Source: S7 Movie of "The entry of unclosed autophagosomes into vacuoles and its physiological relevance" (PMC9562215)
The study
The authors starve yeast of nitrogen to induce autophagy. Earlier work showed that cells lacking the Rab5 GTPase Vps21 (vps21Δ) build up clusters of unclosed autophagosomes around the vacuole after short starvation. They use fluorescence and electron microscopy and biochemical assays to ask what becomes of these clusters later.

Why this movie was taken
To follow clusters and vacuole membrane together in live vps21Δ cells. Green is Vph1-GFP, labelling the vacuole membrane; red is mCherry-Atg8, labelling autophagosomes and related structures. Both channels are merged in one panel. Cells were starved in liquid SD-N medium for 1 h, then placed on a solid SD-N pad and filmed by spinning-disk confocal. One time point per minute, three z-planes 0.5 µm apart (how they were combined is not stated), for about 5.5 h; playback 10 frames/s. The printed clock (h:min:s) starts at zero with imaging, after that first hour of starvation. No scale bar is shown in the frames supplied.

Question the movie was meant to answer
Where is the Atg8 signal relative to the vacuole membrane during continued starvation, and does that change over time?

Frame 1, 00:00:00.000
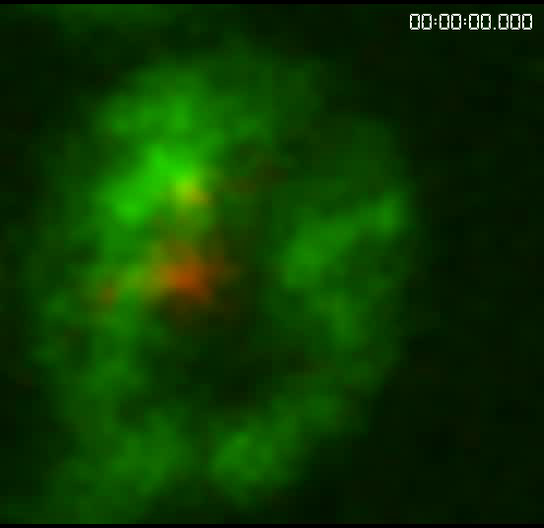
Nitrogen starvation silences TORC1 in yeast, releasing the Atg1 kinase complex to start autophagy. A cup-shaped membrane coated with lipid-linked Atg8 grows around cytoplasm, is sealed with ESCRT help, and sheds its outer Atg8. The closed autophagosome then fuses with the vacuole, whose hydrolases recycle the contents. Vph1, a membrane subunit of the proton pump that acidifies the vacuole, marks the vacuole's boundary. Without Vps21, earlier work showed, sealing stalls and unclosed autophagosomes gather beside the vacuole. The experiment asks whether such a cluster stays outside, or is eventually taken up, as starvation continues.

After an hour of starvation, this cell already holds concentrated Atg8: a main patch toward the cell's middle, a smaller spot overlapping the brightest Vph1 region, and a faint one farther out on the same flank. This one-sided grouping fits a stalled cluster, though single autophagosomes cannot be resolved. No vacuole outline is in focus. The broad, patchy band around the cell is mostly dim cytoplasmic background, with brighter patches that may be small, blurred vacuoles. The dark area inside it is probably the nucleus, which carries no Vph1. With blur and possibly merged z-planes, overlap here shows proximity, not entry.

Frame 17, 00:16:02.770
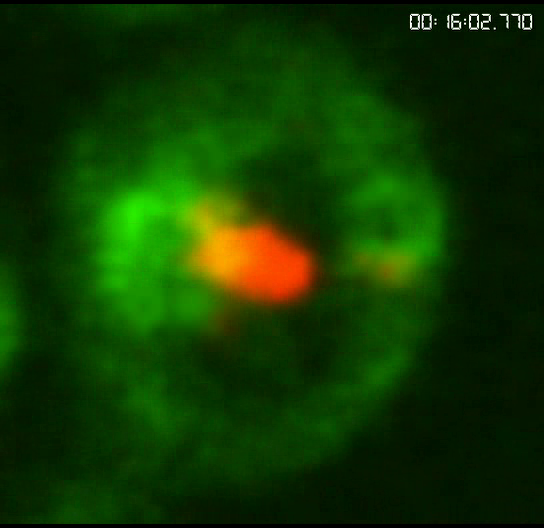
The Atg8 structures gather into one large cluster docked against a vacuole, as expected if autophagosomes keep forming but cannot seal and fuse. Separate Atg8 spots are still apparent at 5 and 8 min; by 11 min a single bright, elongated mass dominates, and it persists to 16 min. Merging of existing structures and new Atg8-coated membrane could both contribute, since starvation is known to induce Atg8 strongly. Movement into focus may exaggerate the gain, because Vph1 sharpens too.

From 8 min, Vph1 outlines a compact vacuole with a darker lumen. The cluster overlaps its rim at one end while most of the mass projects away, so it appears attached outside this vacuole, with no clear uptake. The mass lies between the vacuole and the dark area, probably the nucleus. In vps21 and ESCRT mutants, clusters are known to sit at the nucleus–vacuole junction (PMC11508585), and this position fits. Vph1-labelled compartments also appear across the cell, one with a smaller Atg8 spot beside it at 14 to 16 min, so the cell holds more than one vacuole.

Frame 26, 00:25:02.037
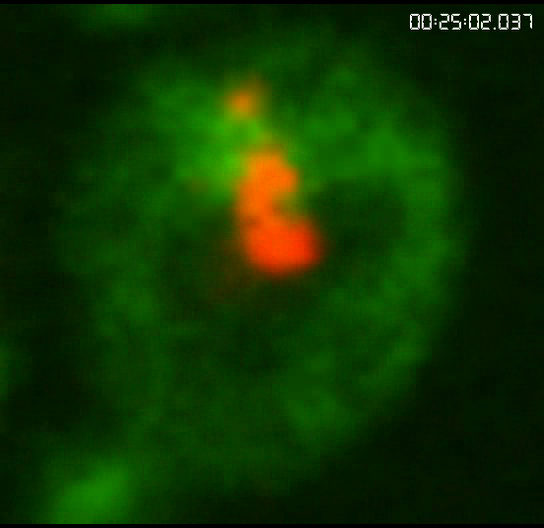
The Atg8 cluster stays docked at the vacuole but proves to be a flexible group of at least two bodies, correcting my impression of a single mass. At 18 min the near part overlaps the rim of a clear Vph1 ring while the far part extends away. From 19 min a narrow waist usually separates the two lobes, which pivot from minute to minute without parting. Such cohesion fits unclosed autophagosomes held together; in yeast, Vac8 and Atg13 help anchor autophagosome assembly sites to the vacuole, and a similar link may hold the near lobe here.

A small Atg8 spot lies over the vacuole at 19 min, fades, and another appears beyond it at 25 min. These could be new assembly sites or cluster members crossing focus. The lumen outlined at 18 min holds no obvious mCherry, so uptake is not evident. Later Vph1 dims and loses its outline, probably through focus change or bleaching, so the reduced overlap does not show detachment.

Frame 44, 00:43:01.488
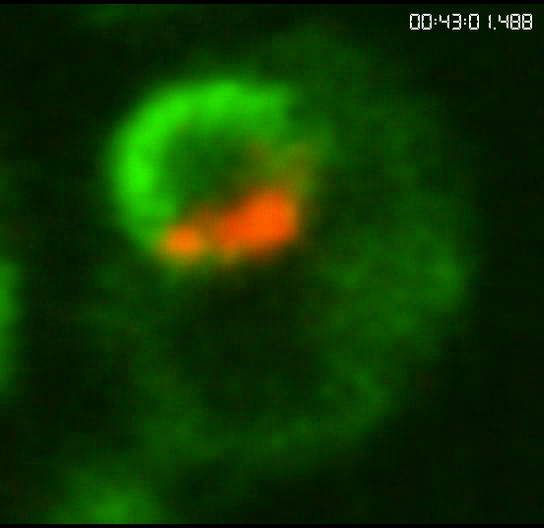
The Atg8 cluster changes from a mass projecting off the vacuole to a band along its edge, so its contact with the vacuole probably broadens. From 28 to 37 min the compact, lobed cluster overlaps one side of the Vph1 compartment, its outline shifting without a lasting split. At 40 min it looks spread out, with a separate spot over the vacuole and a faint arm along the rim. By 43 min the main body and a smaller spot line a stretch of rim where Vph1 is much weaker than on the free side.

Tethered unclosed autophagosomes could be rearranging over the surface, or the vacuole may have rotated or rounded up beneath them. Vph1 can still be traced faintly under the cluster, so the membrane is continuous there but carries little Vph1. In nitrogen-starved yeast, raft-like vacuole domains exclude Vph1 (PMC5462540), and the contact may be such a domain or part of the nucleus–vacuole junction; a tilted membrane could also look weak. The lumen remains mostly dark, so this is closer apposition, not demonstrated uptake. Vph1's strong return makes focus change, rather than bleaching, the likelier cause of its earlier dimming.

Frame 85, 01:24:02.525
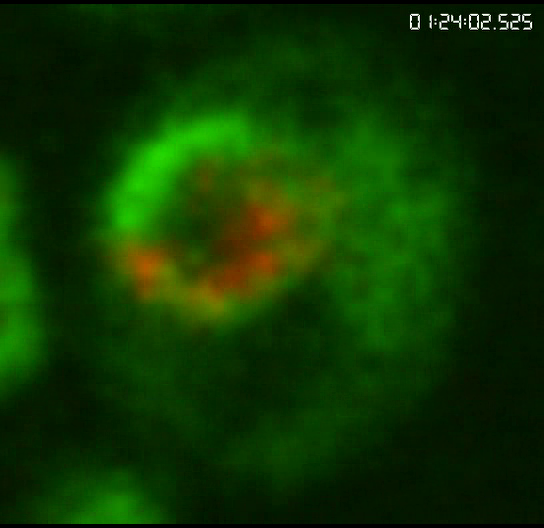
The Atg8 cluster shifts from lining the vacuole to lying partly within its outline, a first but ambiguous hint that some of it may be moving inward. At 50 min it forms a bar along the rim. At 57 min the bar is dimmer, with weak Vph1 along its outer side. A compact mass again dominates the rim from 64 to 77 min, with faint arms beside it. By 84 min it has given way to dimmer patches, several of them inside a weak rim carrying both markers, while another stays at the end of the strong Vph1 arc.

Vph1 stays low along the Atg8 side throughout, falling to roughly a tenth of the free-side level at 70 to 79 min, so the Vph1-poor contact is a lasting feature. The vacuole membrane may be folding around cluster members, but a cluster spread over the vacuole's upper or lower surface could look the same, and Vph1 is blurring by 84 min. Faint mCherry in the lumen changes little from 50 to 79 min, so it could be a small delivered amount or out-of-focus signal. Dimming alone does not show degradation.

A second vacuole across the cell carries its own small Atg8 spot at 57 and 69 min, so not all Atg8 joins the main cluster.

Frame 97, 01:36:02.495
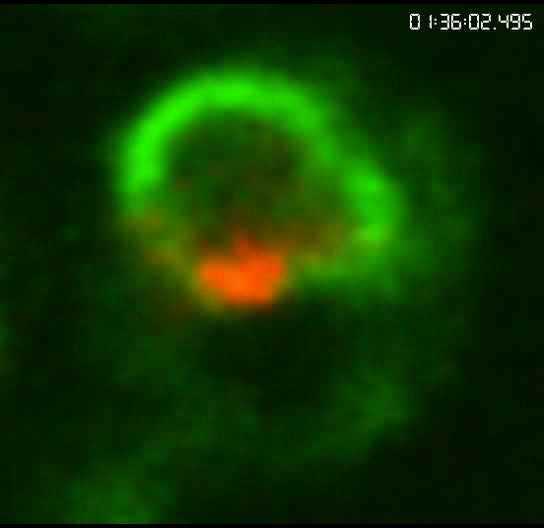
The vacuole appears to fuse with a neighbour while the Atg8 cluster regroups at its edge. From 90 min the Atg8 gathers on one side, and at 94 min it forms a crescent along the rim of a sharp Vph1 ring with a dark lumen. At 94 and 95 min a bright Vph1 line separates this vacuole from a dimmer compartment pressed against it. By 96 min that partition is gone and one Vph1 outline runs round a bulge where the neighbour sat. This is how homotypic vacuole fusion, which depends on Ypt7 and SNAREs, would look.

The dark lumen at 94 min weakens the hint of inward movement: the patches inside the outline at 84 to 86 min more likely lay over the vacuole's upper or lower surface. Both markers blur at 88 min, pointing to focus or rotation. By 96 min the Atg8 is again a compact, bright mass with a short inward projection, so the earlier dimming was not lasting loss.

Vph1 remains about five times weaker along the Atg8 contact than on the free side, fitting a contact domain that excludes it. The projection could be a shallow indentation, but uptake is not shown.

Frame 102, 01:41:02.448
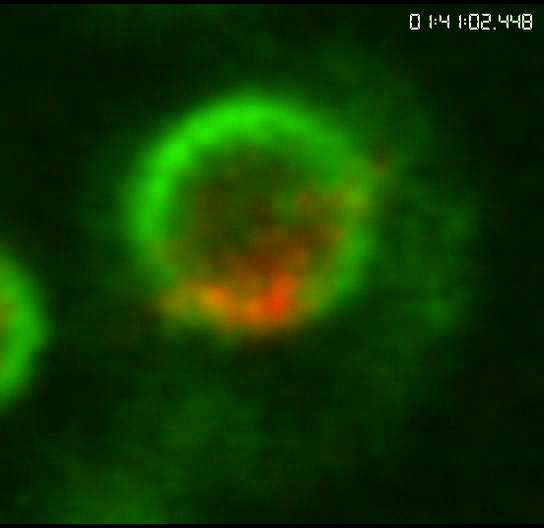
The enlarged vacuole rounds up while the Atg8 cluster stays anchored to it, then spreads partly inside its outline. The side bulge disappears by 98 min, leaving a nearly circular Vph1 ring whose radius is about 8% larger than at 94 to 95 min. A neighbour simply drifting away would not enlarge the ring, so this supports fusion, with membrane tension then pulling the merged vacuole into a sphere. Vph1 now runs closer to the cluster on both flanks and is weakest only at the brightest Atg8 contact.

The cluster remains compact through 100 min, with a smaller patch along the adjoining rim at 97 to 98 min. By 101 min it is dimmer and uneven along the rim, and a faint mCherry zone reaches well into the outline. Even the side of the lumen away from the cluster is about twice as bright by 100 min as at 94 min. Fusion may have brought mCherry from the neighbour, or delivery from the cluster may be beginning; out-of-focus light could contribute. The similar spread of the cluster at 84 min reversed, so tilt over the vacuole's surface is still plausible. Uptake would need inward signal that persists.

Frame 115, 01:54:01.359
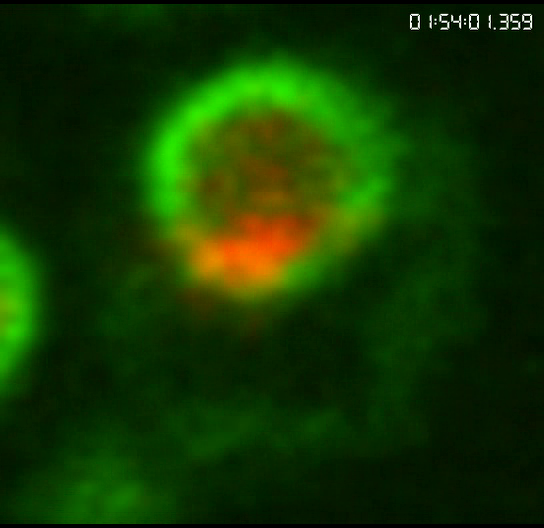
The vacuole begins to fill with mCherry, and Vph1 returns along the cluster contact, so delivery and membrane remodelling now proceed together. On the side of the lumen away from the cluster, mCherry rises steadily, about 50% between 103 and 112 min, while the cluster itself grows little brighter. Stray light from the cluster therefore cannot explain the gain; some Atg8 or freed, protease-resistant mCherry is probably reaching the lumen. The surrounding cytoplasm stays dark.

Over the same minutes the weak Vph1 stretch under the cluster fills in, from about a fifth of the free-side level just before to about half by 108 to 114 min, leaving a continuous ring by 112 min. Membrane gained from the recent fusion may be spreading its Vph1 around the vacuole, or the contact domain may be dispersing.

Two Atg8 patches at the contact, distinct at 103 to 105 min, become a connected mass with an inward projection by 108 to 112 min, and by 114 min the cluster is broad and bright. Its outer part overlaps Vph1 while its inner part is mostly mCherry, so much of its mass now lies inside the outline. It still touches the rim, so full uptake is not shown, and a position above or below the vacuole remains possible.

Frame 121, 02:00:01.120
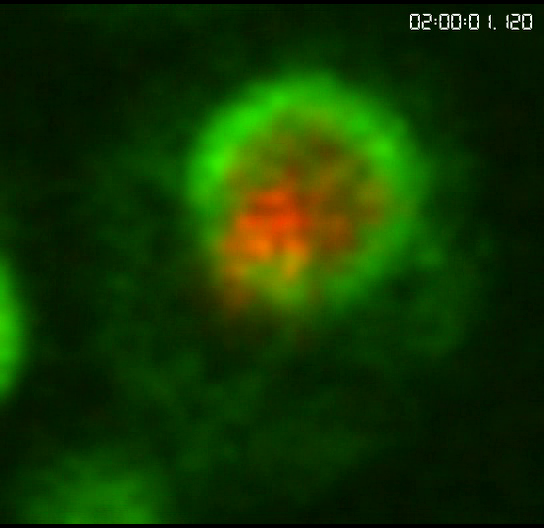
The Atg8 cluster moves deeper into the vacuole's outline while keeping a trailing connection to the rim, so uptake becomes more likely than a brief tilt. At 115 min it is a band lined on its outer side by Vph1. An inward lobe grows at 116 to 117 min, and by 118 min the inner part is partly distinct from a rim-side part. The inner part remains well inside at 120 min, meeting the test of persistence I set earlier, although dim mCherry still extends just beyond the rim.

A continuous Vph1 ring runs outside the cluster, weaker there than on the free side. No Vph1 gathers around the inner part, so any membrane enclosing it must be poor in Vph1. That could be an infolded, Vph1-excluding domain, or autophagosome membrane alone after its outer layer has fused with the vacuole; release into the lumen is not established.

The cluster also becomes dimmer and patchier by 118 to 120 min as mCherry continues to strengthen across the lumen. Cluster material may be dispersing inside the vacuole, but members spread over its upper or lower surface could look similar.

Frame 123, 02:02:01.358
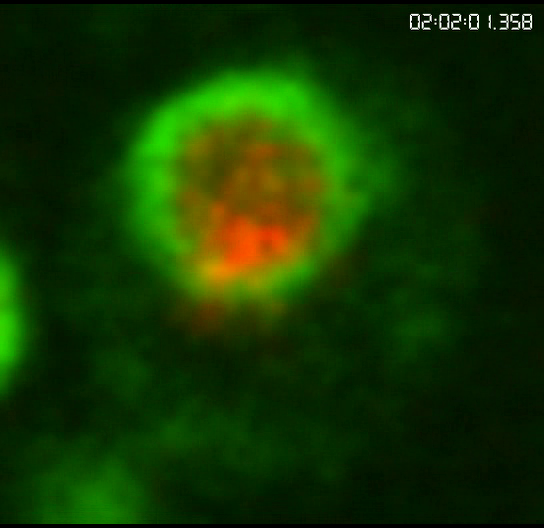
The Atg8 cluster gathers again at the vacuole's edge, then sits mostly inside a continuous Vph1 ring, so inward movement remains likely but is not steady. At 121 min it is a compact, bright mass with a blunt inward projection. This makes the dispersal I suggested at 120 min unlikely for most of the cluster; a change in tilt or focus explains that dimming better. At both 121 and 122 min Vph1 runs along the cluster's outer side, at somewhat more than half the free-side level, so the vacuole's boundary passes outside most of the mass. Faint mCherry just beyond the rim suggests that some members remain outside.

The vacuole shifts farther than its surroundings and the cluster travels with it, showing firm attachment or partial enclosure. mCherry still fills the lumen. Its fine mottle changes completely each minute, so it could be moving material or only image noise and identifies no structures. No membrane is resolved around the inner mass, so complete uptake is still unproven.

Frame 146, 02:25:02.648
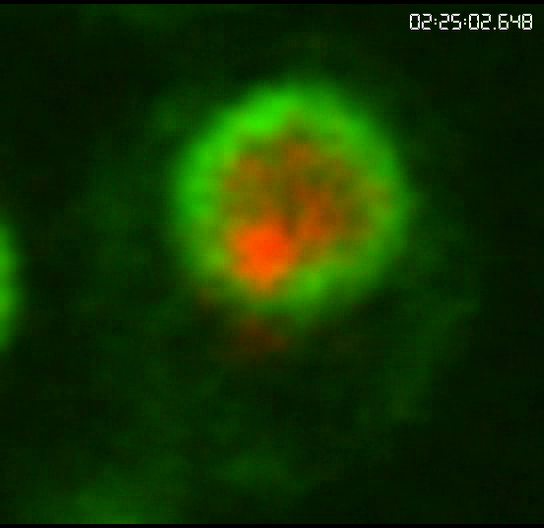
The vacuole now holds most of the Atg8 cluster within its outline, while a fainter Atg8 body stays just outside, so uptake looks increasingly likely but is perhaps incomplete. At 126 min the mass lies inside the Vph1 ring. At 130 min it is dim, with an Atg8 band overlapping the rim, but it is bright again by 134 min, so focus or rotation explains that dip better than breakdown. At 137 min Vph1 runs beneath the mass, separating most of it from the outer body. At 134 and 141 min, faint Atg8 bridges the rim, perhaps a neck or members not yet taken up.

By 145 min the compact mass lies close to the rim again, so it has probably not been freed into the lumen. In other vps21Δ cells, entry of these unclosed autophagosomes needs the Rab Ypt7 and the SNARE Vam3, and clusters also enter in snf7Δ ESCRT mutants (PMC10607680). Fusion of their outer membrane with the vacuole is therefore better supported than ESCRT-driven microautophagy, but neither fusion nor an infolded membrane is resolved here.

mCherry has reached a high level throughout the lumen and stops at the Vph1 ring, even when the cluster is dim, favouring delivered mCherry over stray cluster light.

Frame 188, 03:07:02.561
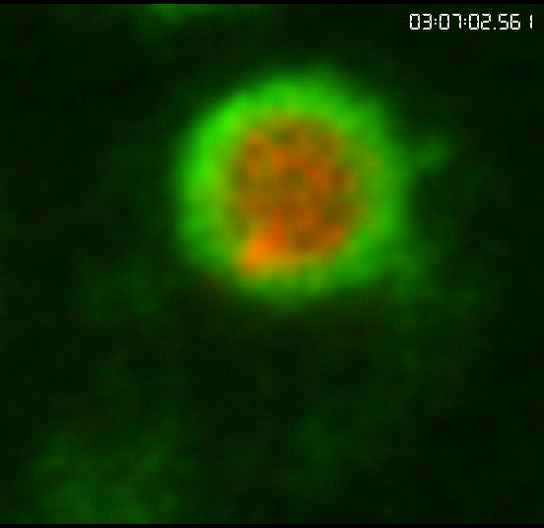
The vacuole keeps most of the Atg8 cluster inside while the last external members disappear, so uptake is nearing completion. At 152 to 159 min the mass lies inside the outline, with Vph1 along its outer side. A faint Atg8 tail still crosses the rim at 166 min, but little Atg8 remains outside from 173 min, as expected if the last members are being drawn in.

The mass shrinks overall but unevenly: it is broad at 173 min, small at 180 min, broad again along the inner rim at 183 min, and a dim patch overlapping the rim at 187 min. Hydrolases may be dismantling the membranes and Atg8, but swings this fast point to focus or rotation as well. Most of the rise in lumenal mCherry was earlier; relative to Vph1 it changes little over these minutes. This suggests that most delivery is done, with freed, resistant mCherry persisting. The residual patch may be unfinished uptake at the membrane, and how the membrane closed around the cluster remains unresolved.

Vph1 also forms a side protrusion from 166 to 180 min, perhaps a small adjoining vacuole or excess membrane.

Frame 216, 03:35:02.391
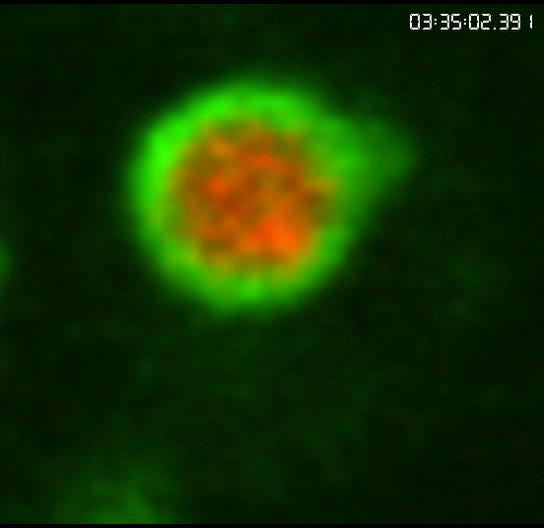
The vacuole now seems to have enclosed nearly all of the remaining Atg8 cluster. From 187 to 201 min the residual patch overlaps or abuts a weaker stretch of the Vph1 rim. At 206 min it is not distinct, but by 210 and 215 min it lies just inside a continuous Vph1 ring, with little Atg8 outside. The patch looks larger at 192 than at 187 min, so focus or orientation, not only breakdown, sets its apparent size.

The patch's shift along the inner rim could mean it has detached into the lumen. However, a Vph1-labelled side lobe shifts in the same rotational direction between 210 and 215 min, so the vacuole may simply have turned with the patch still attached. Release into the lumen is therefore unproven. Vph1 on the Atg8 side, long the weak part of the rim, recovers to about four-fifths of the free-side level by 204 to 215 min, so the former contact is losing its special composition as the last Atg8 moves off it, or has turned away.

mCherry remains strong throughout the lumen, as expected if delivered, protease-resistant mCherry accumulates there. The side lobe contains little mCherry, so it may be a separate small vacuole rather than an extension sharing this lumen.

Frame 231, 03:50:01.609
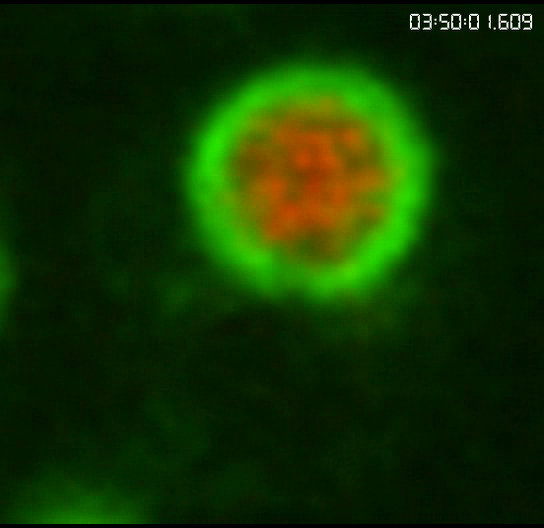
The vacuole keeps the last Atg8 patch inside an unbroken Vph1 ring, with no clear Atg8 cluster left outside, so uptake of the visible cluster now looks essentially complete. From 215 to 228 min the patch creeps along the inner rim while the Vph1 side lobe turns through a similar angle in the same direction. This strengthens the idea that the whole vacuole is rotating with the patch attached or close to the membrane. At 225 min the patch sits farther in, then is back near the rim at 228 min; it may be loosely held or free, but tilt could look the same.

By 230 min the vacuole has shifted abruptly within the cell, and neither patch nor lobe is distinct. The patch may have dispersed under hydrolase attack and the lobe fused or separated, but rotation out of focus could hide both. Persistent mottled mCherry in the lumen fits delivered, protease-resistant protein, and the closed ring suggests the vacuole boundary remained or became intact after uptake.

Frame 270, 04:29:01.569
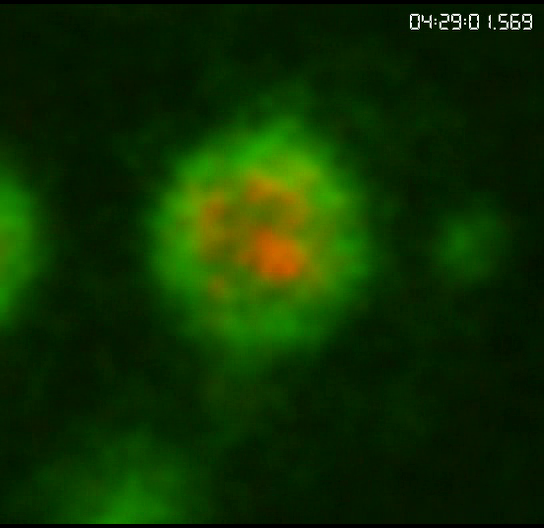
The vacuole still holds a compact Atg8 remnant more than an hour after most of the cluster moved inside, so breakdown is slow or incomplete. The patch is back by 236 min, so the dispersal I suggested at 230 min is wrong; it had probably turned out of focus. It dims at 243 min, then is bright again from 250 to 262 min, well within the Vph1 outline and with no Atg8 cluster outside.

At 256 min a gap separates the patch from the rim, and its later shifts do not simply follow the intermittent Vph1 side lobe. This weakens rigid rotation with the membrane and favours a body loose in the lumen, though it could still be tethered above or below.

By 269 min the patch is nearer the centre, but Vph1 is broad and dim and extends across the interior, suggesting focus nearer the vacuole's cap. Lumenal mCherry is patchier there too, so neither vacuole shrinkage nor loss of mCherry can be inferred. A neighbouring vacuole also contains mCherry at 250 to 256 min, so delivery is probably not unique to this one.

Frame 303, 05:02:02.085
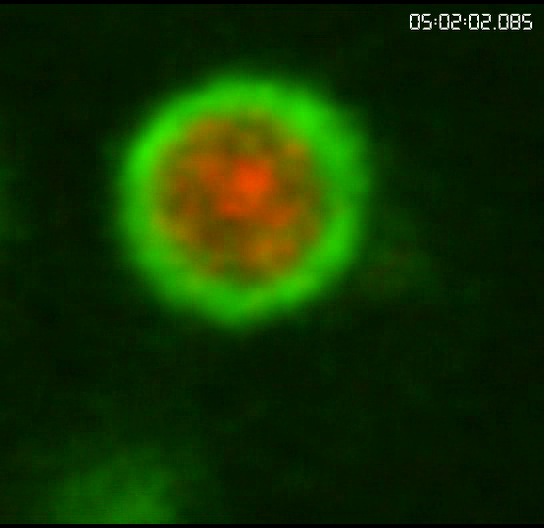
The vacuole keeps its Atg8 material enclosed, and the remnant now looks less like a fixed compact body, consistent with slow breakdown in the lumen. The remnant is a distinct spot toward one side of the lumen at 274 and 280 min. From 286 to 296 min only changing, mottled mCherry patches are resolved, but a brighter central patch appears by 302 min. That may be the same remnant back in focus or a transient concentration of delivered mCherry, so complete dispersal cannot be claimed.

At 302 min a crisp, continuous Vph1 ring surrounds this patch, with lumen between the two all round. This favours material free inside, although attachment above or below remains possible. The broad ring also supports focus, not shrinkage, as the cause of the smaller outline at 269 min.

Dim Vph1-labelled side compartments come and go, and at 280 and 296 min one carries faint mCherry, so small neighbouring compartments are not always mCherry-poor. No large Atg8 cluster re-forms outside.

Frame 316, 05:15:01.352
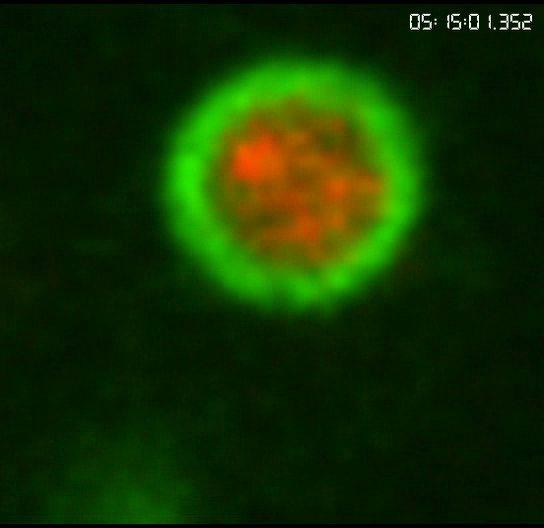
The vacuole keeps the Atg8 material inside, where its brightest part changes place within minutes. The central spot at 302 min gives way to mottled mCherry at 304 and 306 min. Concentrations return as a broad patch at 308 min and a compact spot near the centre at 311 min, which then moves outward to become a bright patch near one side of the rim by 315 min. If these are one remnant, it has not fully broken down and is moving in and out of focus; transient pooling of delivered mCherry could look similar.

Between 311 and 315 min the patch changes its place relative to the Vph1 ring, unlike the anchored cluster earlier. A loose body in the lumen would behave this way, but turning of the vacuole around a patch held above or below would look the same, and no landmark on the ring separates them.

Vph1 stays a continuous ring of nearly constant size, as strong beside the patch as elsewhere, so the vacuole's boundary appears intact. No Atg8 cluster re-forms outside.

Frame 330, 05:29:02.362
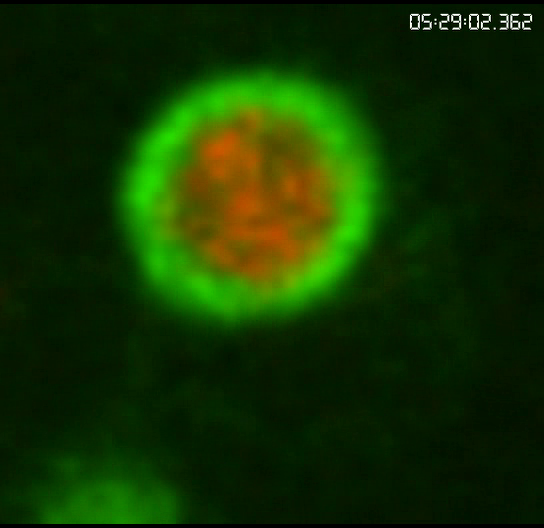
The vacuole remains a closed compartment holding the mCherry, and nothing here suggests that the Atg8 material returns to the cytoplasm. A patch lies near one side of the rim at 315 and 317 min, broadens by 320 to 322 min and is barely distinct at 324 min. It is brighter again at 327 min and weaker at 329 min, so this fading is not evidence of final breakdown. Because the patch keeps recurring in roughly the same sector of the lumen, loose tethering fits as well as slow movement of a free body.

Vph1 still forms a continuous, even ring of similar size. Over the whole movie, Atg8 goes from a cluster docked outside the vacuole to signal within its lumen. Work on the same mutant finds that this entry needs Ypt7 and Vam3 (PMC10607680), which favours fusion of unclosed autophagosomes with the vacuole; how the opening is handled during such fusion is unknown, and no fusion of an autophagosome was resolved here. mCherry's resistance to hydrolases probably explains why lumenal signal persists.

